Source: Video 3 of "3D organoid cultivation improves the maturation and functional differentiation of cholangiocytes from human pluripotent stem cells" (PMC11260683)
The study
The authors differentiate human iPSC lines (iNFB3, IB0102) and the ESC line H9 stepwise over 28 days into cholangiocytes, the cells that line bile ducts. In the last stage, clumps of progenitors are grown in Matrigel domes with EGF, and compared with 2D culture.

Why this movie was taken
Not stated. It appears to be a transmitted-light view of the 3D culture, with one large cell mass near the centre and part of another at the left edge, presumably organoids. No fluorescent marker is apparent. Cell line, culture day and treatment are not given; a link to the paper's forskolin swelling assay (10 µM, DMSO control, up to 120 min) is possible but unconfirmed. Single panel; no clock or scale bar is visible in the frames supplied. It is unknown whether this is real time, time-lapse or a change of focus.
Question the movie was probably meant to answer: what do the 3D-cultured structures look like under the light microscope, and does anything about them change during the recording?

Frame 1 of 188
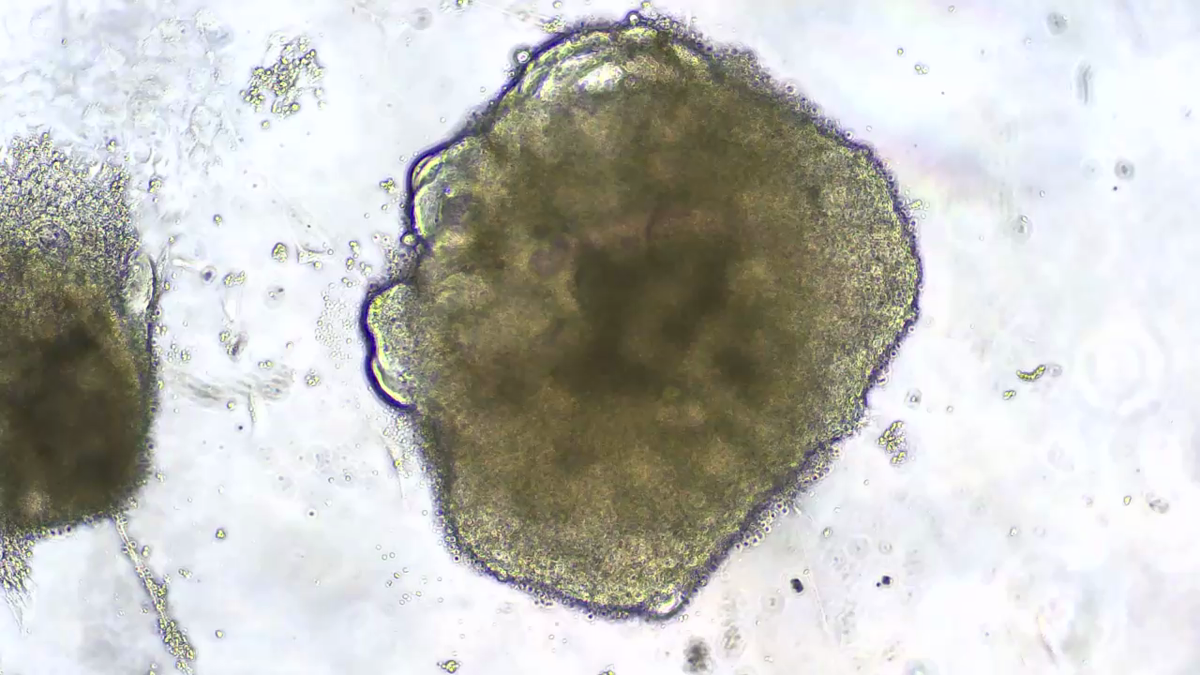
Cholangiocytes line the bile ducts as a polarised epithelium. In the body they modify bile by moving chloride, bicarbonate and water into the lumen, with cAMP opening the apical chloride channel CFTR. In this study, progenitor clumps from human pluripotent stem cells mature in Matrigel with EGF, which supports their survival and growth while the matrix gives cells a basal cue for polarity. If this clip belongs to the forskolin assay, the test would be whether raised cAMP drives fluid into closed lumens and swells them; that link is unconfirmed, so for now the question is simply whether the tissue changes.

At the start, the central organoid is a compact, many-layered tissue rather than a thin-walled cyst: its core blocks most of the transmitted light, through cell thickness and perhaps dead material, which unlabelled light cannot separate. Its margin is thinner, and along one flank the tissue bulges into smooth, translucent domes, probably epithelium over small fluid-filled spaces, though solid buds or folds are possible. The neighbouring mass has a similarly dense core, a looser fringe of cells and a cellular strand reaching away from it, suggesting outgrowth. Rounded single cells or fragments lie around both, probably shed or never incorporated. Cholangiocyte identity and function cannot be judged from shape alone.

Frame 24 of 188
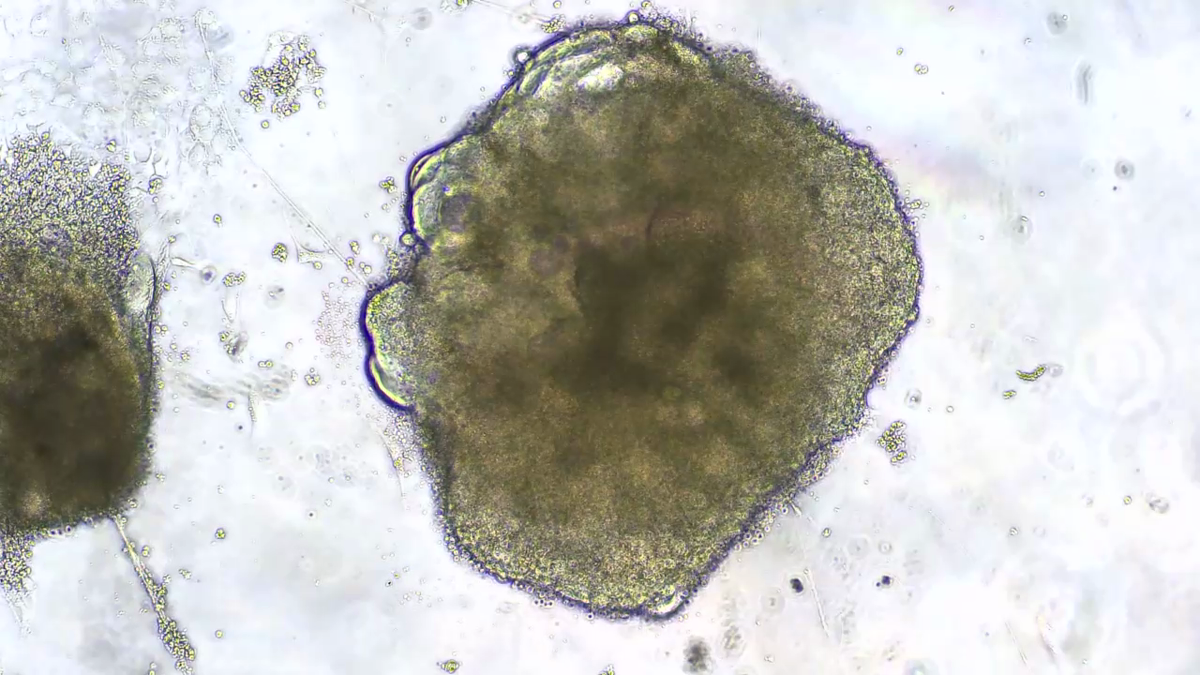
The organoid shows no growth, swelling or collapse here: its outline and the translucent domes on its flank keep their size, so there is no sign of fluid filling or emptying a lumen. The neighbouring mass and the scattered cells also hold their positions.

What emerges is a thin, straight strand running from the sparse cells above the neighbouring mass to the notch between two domes of the central organoid. It sharpens gradually along a path already faintly marked, while finer lines appear elsewhere, including beyond the organoid's opposite margin, and the small rounded cells become crisper. That combination fits a change of focus better than a process growing out from a tip. The strand could be a long cell extension, perhaps from a fibroblast-like or neurite-bearing cell, or a taut matrix fibre pulled by the tissue; unlabelled light cannot decide. If focus is moving, the shading inside the domes cannot yet be read as physiology.

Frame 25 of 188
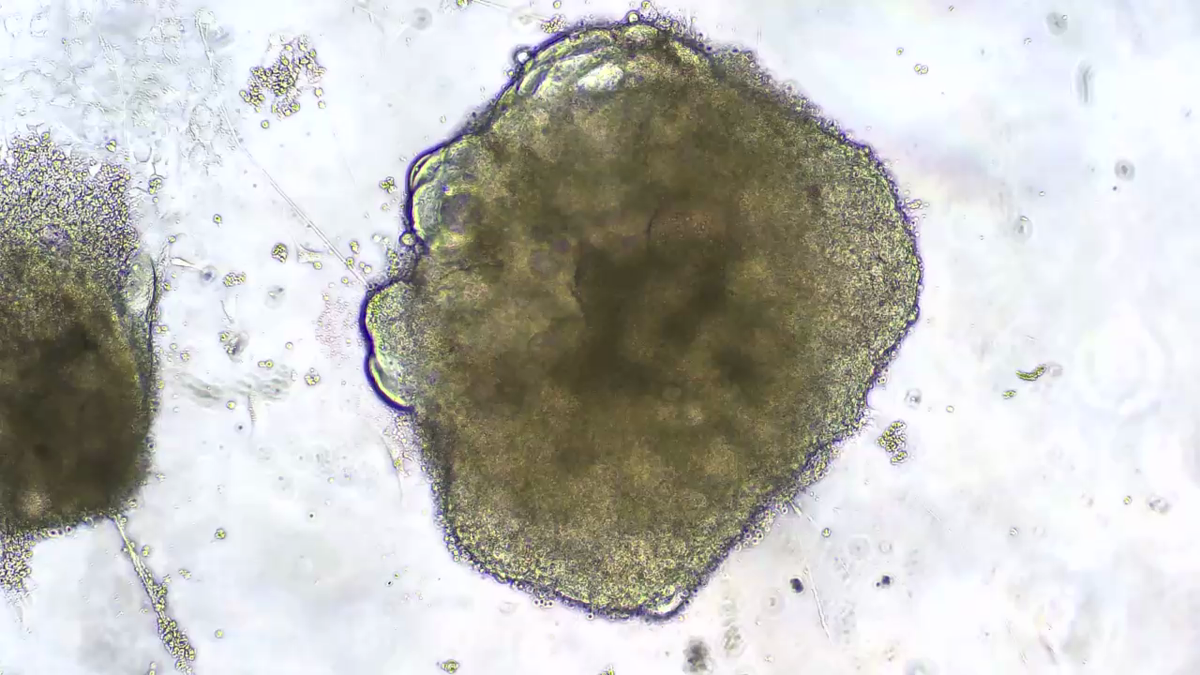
The organoids do nothing measurable over this single frame step: the central organoid's margin and domes, the neighbour's edge and the strand between them all keep their shape and position. One step this short says nothing for or against slow processes such as fluid secretion into a lumen.

The sparse cells between the two masses do bear on the strand. Beside it sits a flattened cell drawn out into pointed corners, and near the neighbour's edge another cell carries a tapered process, whereas most cells around them are round. Spread, pointed cells are usually attached and pulling on their surroundings, so a long cell extension or a matrix fibre under tension both remain plausible. They could be mesenchymal-like cells or epithelial cells that have left the mass; shape cannot decide. The neighbour also bears a smooth, clear blister on its flank, so such domes are not unique to the central organoid.

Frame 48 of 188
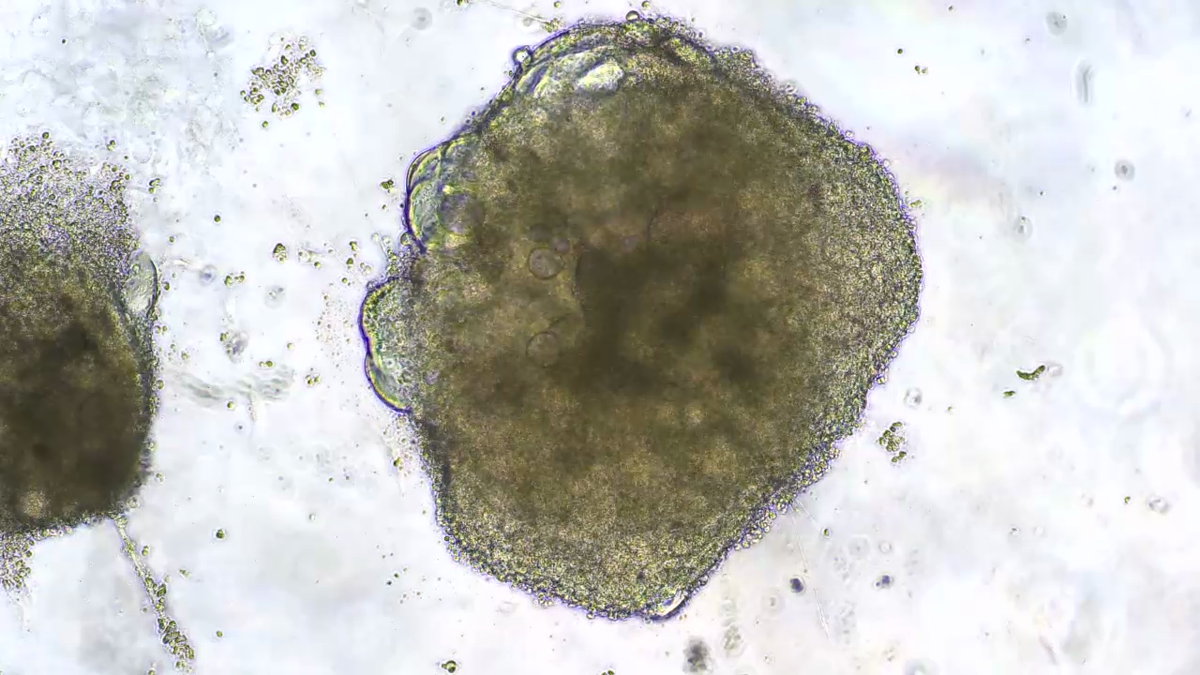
The organoid keeps its size while the plane of focus moves to another level of it, so this interval again shows no fluid secretion or lumen swelling. The strand fades along its length without retracting or recoiling, as a withdrawn cell process or a snapped taut fibre would. The scattered round cells turn from bright to dark together without moving, which points to focus rather than sudden cell death.

The new level gives some anatomy. The pointed cells between the masses dim with the strand, so they probably lie in the same layer, perhaps spread along the gel or dish floor. The flank domes lose their heavy rims and show a finely granular lining and internal folds, which favours cell-covered tissue over empty blebs. Over the dense body, round, thin-edged outlines come into view; they could be small cysts, vacuolated or swollen cells, or surface blebs. Unlabelled light cannot show whether any is a polarised, duct-like lumen.

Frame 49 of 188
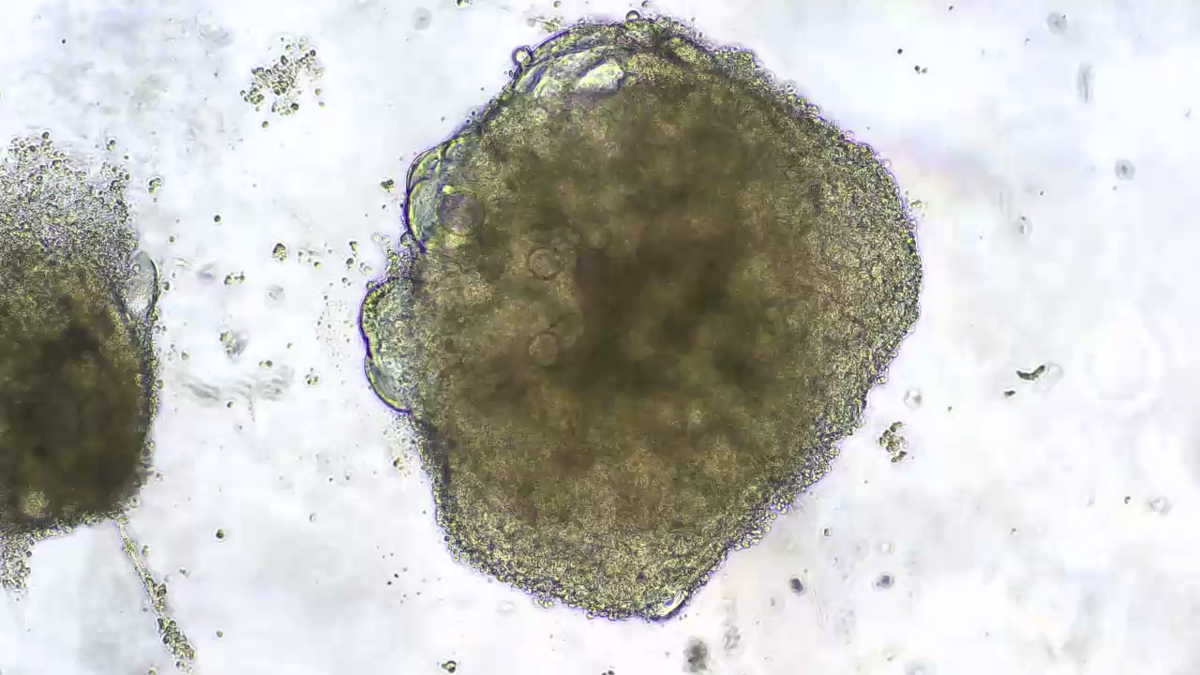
The organoid shows no biological change over this single step: its margin, its flank domes and the neighbouring mass stay the same size, so there is still no evidence of fluid entering or leaving a lumen.

The round bodies over the dense tissue look different all at once: the larger one beside a flank dome gains a crisper rim, small ones near the upper body fade, and the lower clear body looks slightly narrower. The whole picture is redrawn in this step, as it was 24 frames earlier, while the steps around it change far less. The jump therefore most likely comes from video encoding and cannot place the bodies at different depths or show cysts forming or bursting.

Their size is firmer evidence. Each clear body is roughly three times as wide as the loose round cells nearby, which makes a single swollen cell less likely than I suggested and favours small cysts or large surface blebs. The upper one shows a second contour inside its rim, perhaps a wall around a cavity, but an optical fringe or the redrawing could look the same, and no cell lining is resolved.

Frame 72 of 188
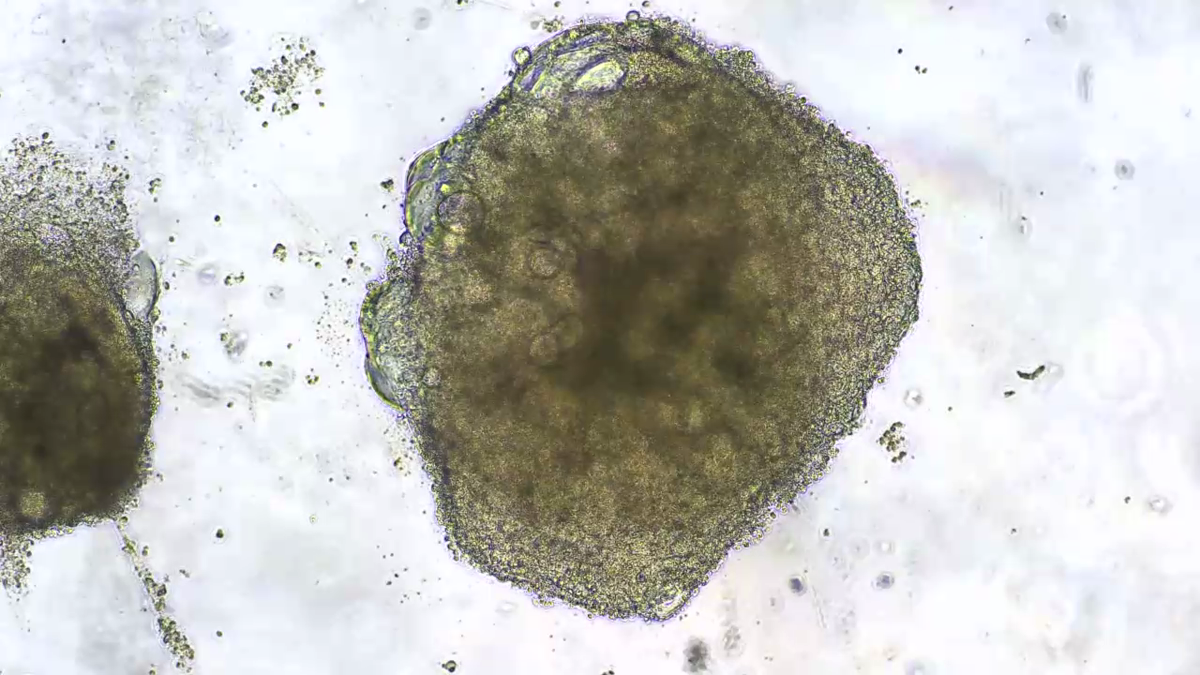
The organoid neither swells nor shrinks over this interval: its margin, flank domes and the neighbour's blister keep their outlines, so net fluid transport into a lumen remains undetected. The domes' dark rims thin and their folds sharpen while the scattered cells stay put, as expected from a further slow change of focus.

The new level shows the outer tissue as closely packed, rounded, cell-sized units, more like a compact aggregate than a smooth epithelial shell. At the upper margin, a clear lens-shaped pocket sits among curved folds without widening; it could be a fluid-filled cleft or cyst, but no lining is resolved. The lower clear body over the dense tissue has a partner pressed against it, and neither expands.

The mass spans roughly forty or more loose-cell widths. In other dense cultures, oxygen and nutrients penetrate only a limited number of cell layers, so the static dark core may be poorly supplied or partly dead, although thickness alone could darken it.

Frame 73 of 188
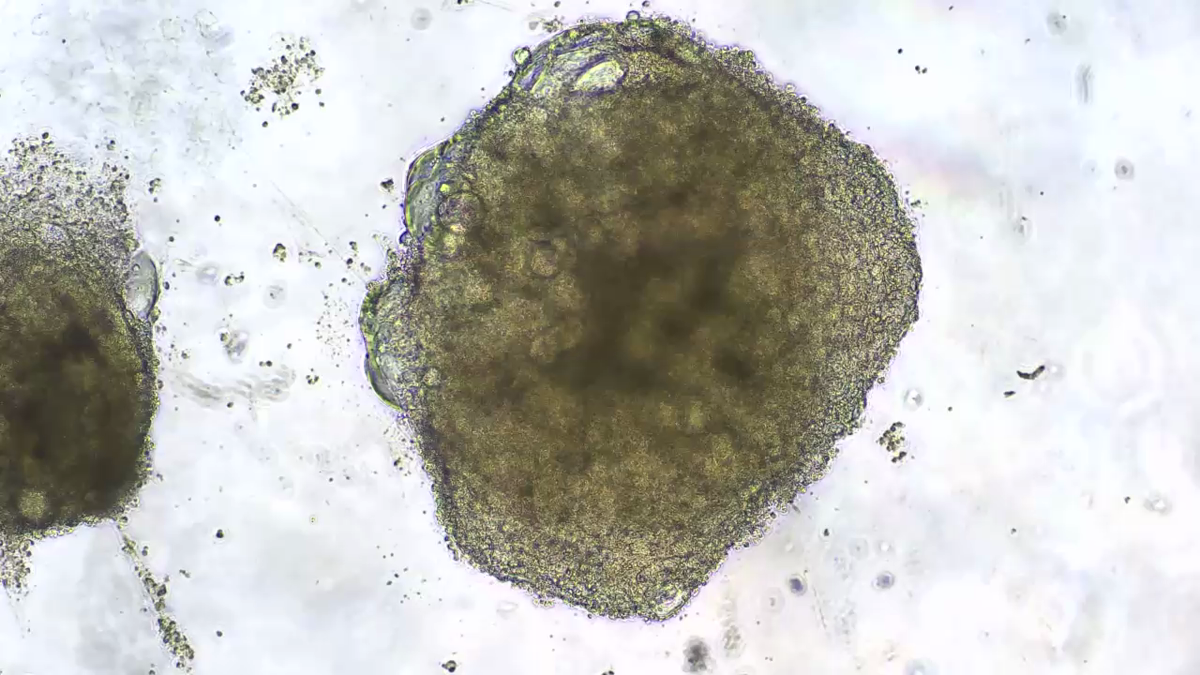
The organoid does nothing detectable over this single step: its margin, the flank domes, the clear pocket among the upper folds and the neighbour's blister all keep their size, so no lumen has visibly filled or emptied.

The round bodies over the dense tissue lose contrast without moving or shrinking. The lower pair's thin rims nearly vanish, leaving two adjoining paler patches, and the upper body loses much of its rim, while the larger one beside the flank dome keeps its own. A ruptured cyst would be expected to collapse or distort the tissue around it, and neither happens. Fine texture across the whole core is redrawn in the same step, the third such jump at a regular spacing of 24 frames, so video encoding explains the sudden fading better than biology. It may be catching up with a focus change that built up unseen.

The body beside the dome keeps a granular interior within its rim, so it could be a cell-filled bud or a cyst seen through its cellular wall.

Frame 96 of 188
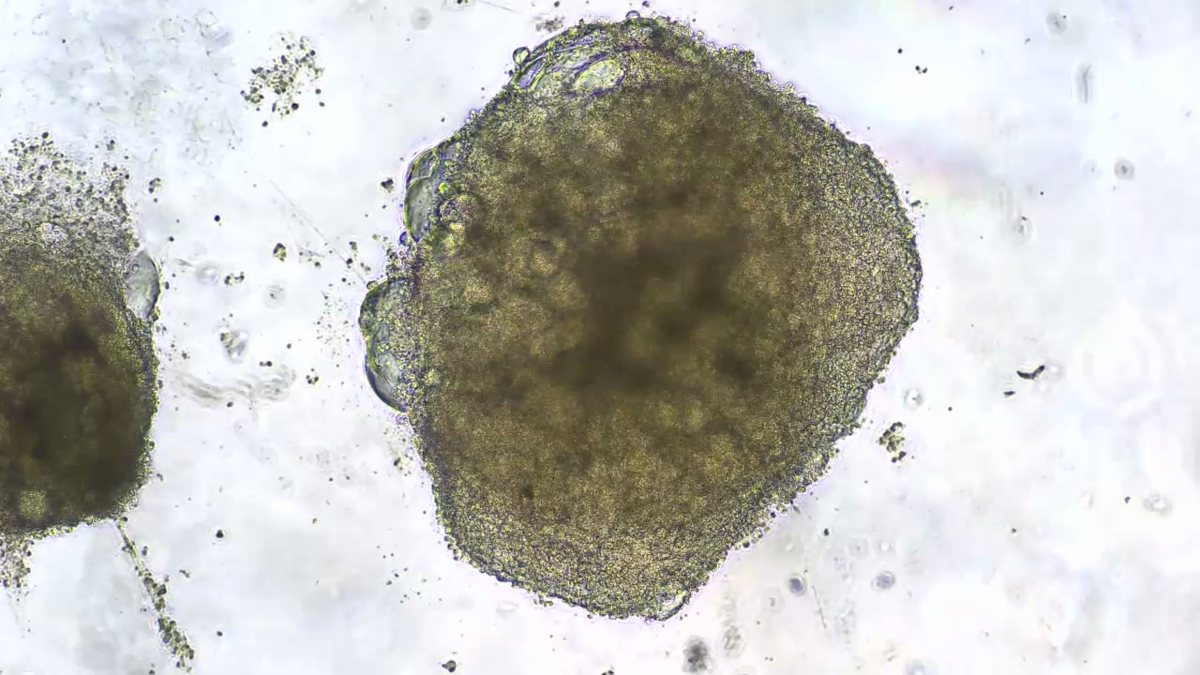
The organoid keeps its size and shape again: the outer margin, the flank domes, the upper pocket and the neighbour's blister neither widen nor sink, so no net fluid movement into or out of a lumen can be seen. The scattered cells also stay put, so there is no detectable migration.

The strand between the masses comes back on exactly its old path, now as a single dark line where it was a pale core between dark edges at its sharpest. It was therefore never withdrawn or snapped. A transparent thread loses contrast and then reverses it as focus passes through its level, and the scattered cells' switch from bright to dark fits the same movement.

The upper flank dome gives the most new anatomy. A thin, angled line sharpens across its clear interior while its outline stays fixed, dividing it into smaller lobes. Focus reaching an existing boundary explains this better than a wall being built. It could be the shared wall of two small cysts or a fold of one epithelial sheet; a continuous lining would have to be shown by staining.

The rim of the body beside the dome softens without collapse or distortion nearby, which again argues against rupture. A small dark spot that emerges in the organoid's lower part could be a dying cell or debris at this depth, but unlabelled light cannot tell.

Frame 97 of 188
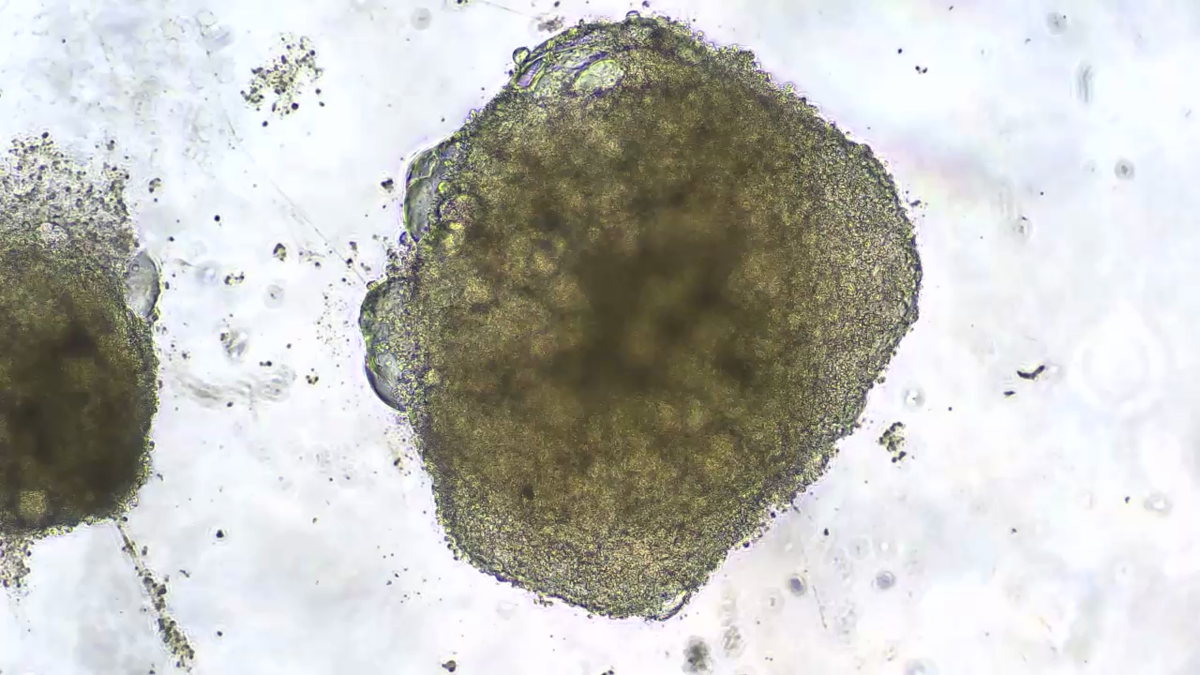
The organoid does nothing detectable over this single step: its margin, flank domes and upper pocket, and the neighbour's blister, all keep their outlines, so no lumen has visibly filled or emptied.

Fine shading is redrawn across the whole picture at once, in the dense core and the domes alike. This is the same jump as at frames 25, 49 and 73, evenly spaced, and the core's shading hardly changes between jumps. Cell death or clearing would not keep such a rhythm, so video encoding is the likelier cause, and slow changes inside the core could be hidden from view until the next redraw. Paler patches several cells wide persist around the core, suggesting uneven tissue density; they could be looser cell clusters or small buried cavities, and no lining is resolved.

The small dark spot in the organoid's lower part stays put with a slightly clearer edge, which favours a real object, perhaps a dead cell or pigmented debris, over a passing artefact.

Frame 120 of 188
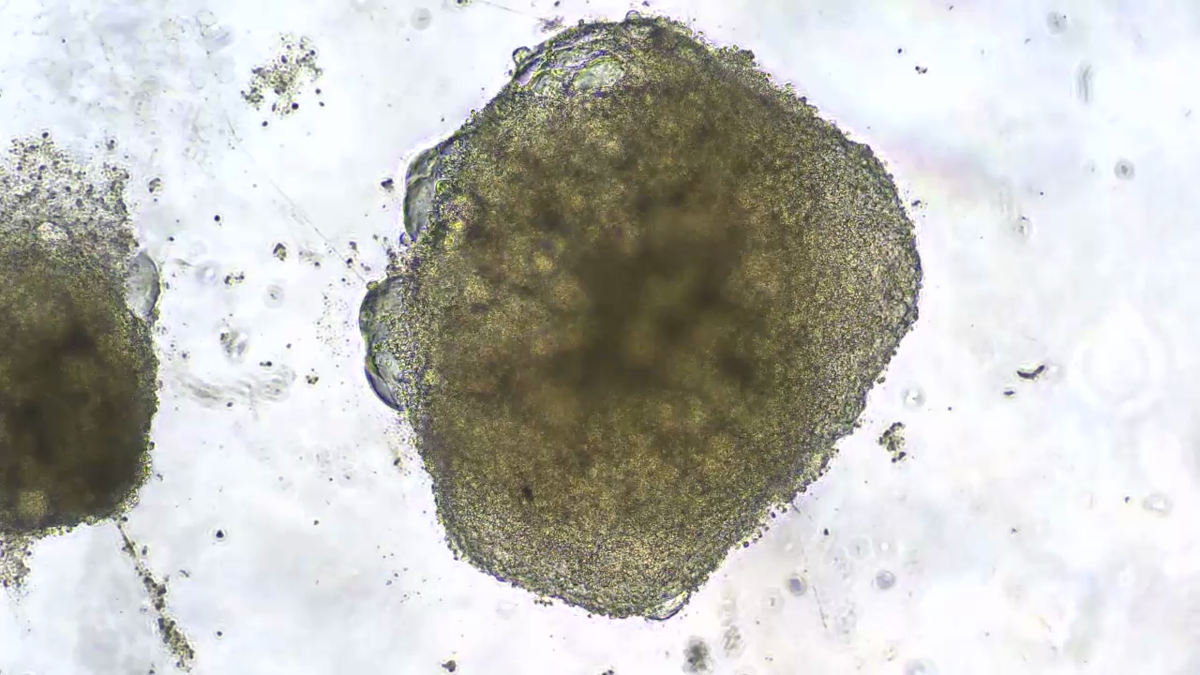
The organoid still neither swells nor shrinks: its margin, both flank domes, the upper pocket and the neighbour's blister keep their outlines, and the scattered cells stay put. This cannot be read as failed secretion. In gallbladder organoids, which are cystic, forskolin raised size by only about 10% in an hour [PMC9171199], and here neither the elapsed time nor any stimulus is known.

The lower flank dome gives the clearest anatomy. Its two-lobed outline was there from the start; what sharpens now is an internal boundary that separates the lower crescent from a clear space beside it, without either compartment enlarging. Like the upper dome, it probably contains adjoining small cysts or one folded epithelial sheet, brought out by a slight focus change. The body beside the upper dome gradually loses its round rim and blends into the granular cells around it, with no collapse, which makes a cell-filled bud somewhat more plausible than a clear cyst. The dark spot in the organoid's lower part persists, again favouring a real inclusion.

